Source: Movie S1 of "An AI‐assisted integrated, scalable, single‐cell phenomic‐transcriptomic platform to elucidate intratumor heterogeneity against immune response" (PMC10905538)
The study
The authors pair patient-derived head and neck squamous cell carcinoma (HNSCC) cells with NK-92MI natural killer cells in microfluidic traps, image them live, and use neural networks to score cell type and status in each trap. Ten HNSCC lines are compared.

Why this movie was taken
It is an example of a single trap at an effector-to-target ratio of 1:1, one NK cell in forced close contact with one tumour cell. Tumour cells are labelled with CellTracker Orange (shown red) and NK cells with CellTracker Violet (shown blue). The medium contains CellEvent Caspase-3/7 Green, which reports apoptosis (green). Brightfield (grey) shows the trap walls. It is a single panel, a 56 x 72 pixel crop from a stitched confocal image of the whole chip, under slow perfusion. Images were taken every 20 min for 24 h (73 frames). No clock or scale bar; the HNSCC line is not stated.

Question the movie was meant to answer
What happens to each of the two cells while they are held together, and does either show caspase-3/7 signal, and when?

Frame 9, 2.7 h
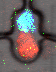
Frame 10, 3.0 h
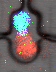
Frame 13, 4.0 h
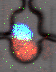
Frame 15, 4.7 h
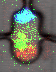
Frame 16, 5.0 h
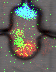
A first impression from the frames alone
Caspase-3/7 onset and large-scale spread of tumour contents appear in the same 20-min step. Frames: the target is compact and without clear caspase signal through 4.3 h. At 4.7 h it has a strong compact caspase-3/7 patch, its lower body has dimmed, and dilute CellTracker and caspase-channel signal fill the trap up to the NK cell. Known: classical apoptosis keeps the membrane closed at first, and lysis usually comes later. Inference: caspase activation and membrane failure or ballooning are nearly coincident, as in gasdermin E-driven lysis or combined perforin damage and granzyme entry. A giant bleb or an unseen earlier hit is also possible. This is the clearest event in the movie, and a caspase-positive label alone would miss its lytic character.

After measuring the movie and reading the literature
Tumour cell turns caspase-positive as its dye spreads
In one of three filmed traps the tumour cell lit up for caspase-3/7 and its dye spread up to the killer cell between two images 20 minutes apart; in the other two the dye also dropped suddenly, but the caspase signal had begun earlier or the timing was unclear.

First, what cannot be tested: there is no membrane or impermeant DNA dye, no inhibitor and no image between 4.3 and 4.7 h. So membrane failure, its order relative to caspase activation, and the pathway remain inference.

One tumour cell and one NK-92MI cell share a trap. Up to 4.3 h the tumour cell is compact with almost no caspase-3/7 signal. At 4.7 h it carries a dense green patch, its bright red core has halved in area, the NK cell has moved about 17 pixels up, and dilute red and green signal fills the gap. Target green pixels rise from 0.028 to 0.269; upper-lumen red rises from 2.3 to 23.1 while off-trap red is flat. The red fall is the largest of the movie's 72 steps. Walls and background are steady, so focus and display are not the cause.

Some dye probably left: red after the event is 0.72 of that before. But one estimator shows no loss in the first step, only later, body area is constant, and red haze stays for over 3 h. The green haze, by contrast, is gone in 20 min and most of the patch in 40 min. A swollen leaky ghost keeping protein-bound CellTracker would explain both; a large, mostly closed bleb remains the main rival.

Counting targets: abrupt red loss with new haze occurs in 3 of 3 movies, each time as that movie's largest fall. Same-step caspase onset occurs clearly in 1 of 3. In S2 a weak green rise begins several frames earlier, haze lags one frame and red is noisy. In S3 green builds for about 3 h before the loss. Coincident onset is therefore one cell's behaviour, not a property of the assay.

The source prints this trap in Figure 1e as a 'death event'. All figures and the supplement were viewed; none treats dye spread or death mode, and a text search found only general granzyme/perforin statements. The nearest paper opened, PMC8323222, already shows NK cells killing epithelial cancer cells with abrupt content loss during blebbing. Caspase-3-driven ballooning and GSDME pyroptosis in head and neck cancer lines are also known. What is left is the joint timing in one NK-HNSCC pair.

Verdict: the observation is real; 'coincident' means within 20 min, order unknown. A lytic character is plausible but unproved, and gasdermin E is untested. The modest practical point is that a caspase-positive label pools visibly different time courses.

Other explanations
1. Large apoptotic bleb or fragmentation with the membrane mostly closed: 28%. For: constant body area, most red kept, haze persists, target later forms one elongated body. Against: continuing red loss, rapid disappearance of green haze and patch.
2. Perforin-type damage first, with parallel caspase activity (necrotic or necroptotic NK killing): 17%. For: necrotic NK killing with abrupt reporter loss is documented (PMC8323222); order within 20 min is unknown. Against: the strong caspase patch argues against purely caspase-independent death.
3. Focus, stitching or display artefact, or apparent change from the NK cell uncovering the target: 5%. Against: steady walls and background, largest step of 72. For: NK overlap does bias frame-14 red.
GSDME and other pore formers cannot be separated here.

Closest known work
Nearest: PMC8323222 (opened). Primary NK cells kill epithelial cancer cells by granzyme B, death-ligand or necrotic modes; in MCF7 the reporter is abruptly lost upon extensive blebbing. Same: NK killing, abrupt content loss, mixed modes. Different: NK-92MI and HNSCC here, with a caspase-3/7 dye in the same cell. What is left as new: only the joint timing, in one cell.
PMC5216131 (opened): caspase-3 cleaves DFNA5/GSDME; blebbing proceeds to ballooning. Drug- or virus-triggered, no NK cells.
PMC8188724 (opened): GSDME pyroptosis in head and neck cancer lines after triptolide; no NK cells.
PMC8385055 (opened): NK-target droplets with CellEvent or Sytox, hourly; death mode not separated.
PMC6092488 (search abstract only): granzyme and caspase reporters in NK targets.
PMC10905538: source, read by passages.

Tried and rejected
Focus or brightness jump: rejected. General background rise: rejected, off-trap red flat. Mid-lumen haze window: ambiguous because the living target had filled it earlier; replaced by NK-excluding masks. Green in the exit neck as proof of outflow: dropped, contaminated by the NK cell's own green-channel signal. Green intensity: not quantitative, display near on/off. My first wording, that S2 partly repeats the coincidence, was narrowed: haze there lags one frame and red is noisy.

